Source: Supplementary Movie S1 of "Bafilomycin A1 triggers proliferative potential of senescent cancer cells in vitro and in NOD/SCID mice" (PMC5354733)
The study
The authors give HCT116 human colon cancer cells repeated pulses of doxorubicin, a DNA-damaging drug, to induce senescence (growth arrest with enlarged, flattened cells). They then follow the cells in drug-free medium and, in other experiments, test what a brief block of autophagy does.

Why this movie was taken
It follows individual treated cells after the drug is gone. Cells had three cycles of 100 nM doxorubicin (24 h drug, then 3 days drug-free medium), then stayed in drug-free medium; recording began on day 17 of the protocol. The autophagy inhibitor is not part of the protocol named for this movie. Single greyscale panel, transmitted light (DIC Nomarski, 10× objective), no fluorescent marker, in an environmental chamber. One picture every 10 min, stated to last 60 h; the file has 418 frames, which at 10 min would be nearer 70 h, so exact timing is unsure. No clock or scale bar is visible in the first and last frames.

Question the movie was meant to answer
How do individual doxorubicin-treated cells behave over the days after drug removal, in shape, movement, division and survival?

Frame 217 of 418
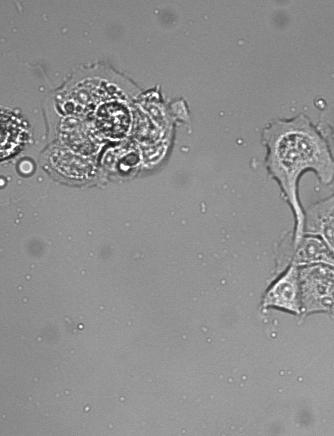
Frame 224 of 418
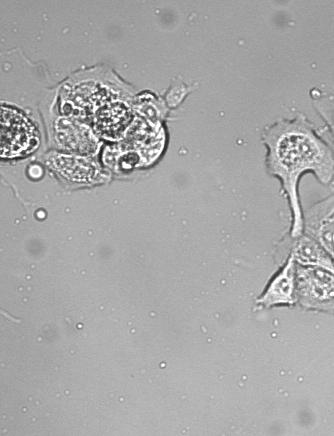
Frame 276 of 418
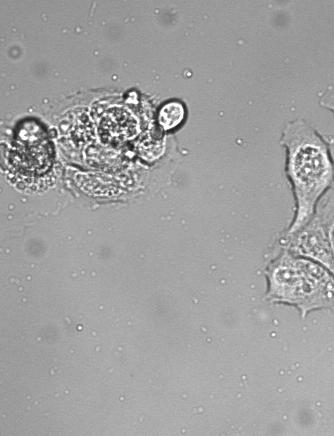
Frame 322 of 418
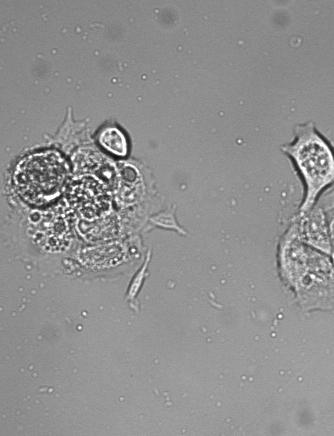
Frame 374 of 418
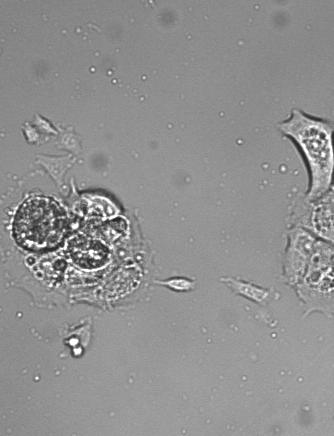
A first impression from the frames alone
A burst of small cells leaves the giant cluster with no division seen to make them. Seen: at frame 276 no spread small cell is free of the cluster. One is at the lower flank at 286, two or more at 298-310, and by 345 about six stand free: two above, two on the far flank and two below. Most slide out from under or between the giants, and no furrow was seen producing the flank and lower cells. They are far smaller than the giants, and some show a nucleus-like ring with a spot. Established: therapy-induced polyploid giant cells are reported to yield small progeny by budding or depolyploidising division. Inference: either giants are shedding nucleated small cells, or a few small survivors divided hidden in or under the cluster. Several exits from several sides within about 10-12 h need explaining either way.

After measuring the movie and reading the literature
Six small cells crawl out beside drug-treated giants
Between about 47 and 57 hours, six small migrating cells come out from one clump of giant chemotherapy-treated colon cancer cells; the paper already shows this with arrows, none of the six can be traced to its birth, and one other small cell divides in the ordinary way at the clump's edge hours earlier.

The deciding test cannot be run here. One transmitted-light plane of one cluster does not show what lies beneath the giants, and none of the six cells (0 of 6) has a visible birth.

The exits themselves are real, 6 of 6. One cell slides from the lower flank at 281-286 and one from the right flank at 291-295. Two push over the upper margin at 316-340 and two below at 333-340. Four of the six are later seen to divide, at 351, 364, 372 and 404, so these are living cells.

The window that was read hides an earlier event. A small cell emerges at the right margin at 137-144, rounds at 242-245 and splits at 246, 5.8 h before the first exit. The bright pair flattens into the upper edge by about 290, where two cells later appear; these divide 17.5 and 19.7 h after frame 246. Parentage is inference: the link is lost for about 25 frames. Against it, the pair stayed refractile for 30-40 frames while another cell's daughters respread in about three, so it may have been dying. Another small cell, touching the cluster at frame 1, rejoined it later.

Even if the parentage holds, that mitosis explains at most 2 of 6. The other four need hidden parents or giants. A rounding detector flagged 5 of 5 known divisions and showed none completed in the open in 276-345, but it is blind inside the cluster.

I favour hidden small dividing cells as the immediate source (about 0.55) over shedding by giants (about 0.3). All five resolved divisions are ordinary-looking, and the paper's own plots show a minority of 2C, SA-beta-gal-negative and Ki67-positive cells on day 13. Against this, some polyploid cells are Ki67 positive too, and the overlap that hides mitosis would hide budding.

The paper reports the event. Figure 2B shows this field with arrows on one, two and six cells, called progeny of senescent cells, and text and movie legend agree. A later MCF-7 paper says that time-lapse cannot tell whether a small cell is under, above or inside a giant. Isolated irradiated giants have been reported to yield small cells.

What is left as new is one seen mitosis of one arrowed cell, which the Results section does not mention. No other movie exists to repeat it. The finding is already in print, so interest is low.

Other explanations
1. Giants shed nucleated small cells by budding, neosis or asymmetric cytokinesis (about 0.3). For: authors' reading; reports in other lines; S and the six emerge with no visible birth; Ki67-positive polyploid cells (Fig. 5D); most cells keep DiI to day 17 (Fig. 2G). Against: 0 of 6 exits shows a bud, neck or furrow; several first appear as lamellipodia beyond a margin. The overlap that hides mitosis would hide budding too, so this is weak.
2. A small cell that had merged into the cluster re-emerges (about 0.1 as a main source). For: N joins at 186-226. Against: one cell, refractile, no division in about 30 h.
3. Cells arriving from outside the field (below 0.03). Against: each was followed from the cluster edge.
4. Anucleate fragments or debris (below 0.02). Against: nucleus-like ring with spot in several, migration, later divisions (T2, T1, one lower cell, one flank cell: 4 of 6).
5. Imaging artefact, splice or timing error (below 0.02). Against: no duplicated frames flagged; published stamps fit 10 min per frame by eye.

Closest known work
PMC5354733 (source; opened, passages, Figures 1-5, supplement text): same event and same six cells; assigns them to giants without a traced birth.
PMC9368617 (opened, passages), nearest other paper: irinotecan-treated MCF-7; time-lapse budding and small cells inside giants by electron microscopy; states that time-lapse 'cannot distinguish without any doubt whether a mononuclear cell is under, above or inside the polyploid/senescent cell'. Same phenomenon and ambiguity; different drug and line.
PMC8334289 (opened, passages): irradiated 4T1 giants in single-cell cloning yield small cells by neosis; has the isolation that this movie lacks.
PMC7504443 and PMC3858113 (search abstracts only): escapers from doxorubicin-senescent breast cancer cells; budding progeny of giant cancer cells.
Left as new: only that one cell arrowed in Fig. 2B as progeny (S) is itself seen dividing by ordinary-looking mitosis before the exits, 1 of 1.

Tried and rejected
General area segmentation was swamped by debris and not used. Tight-box masks merged cells with the cluster or cut them at the box edge; only clean T cells and the cluster were used. A first bright-blob detector fired throughout granular giants. A second with a texture mask returned nothing, not even known mitoses, so its silence was discarded. The third, tuned after the divisions were known by eye and requiring a plain background ring, flagged 5 of 5; it also flags cells that round without dividing, and misses anything in the cluster. Phase-correlation drift gave inconsistent jumps and was not used; fixed dark spots stay in place by eye. Descent of all six from S was rejected on cycle timing. An earlier statement that at least two other hidden parents are needed was narrowed: one parent dividing twice could also give four.

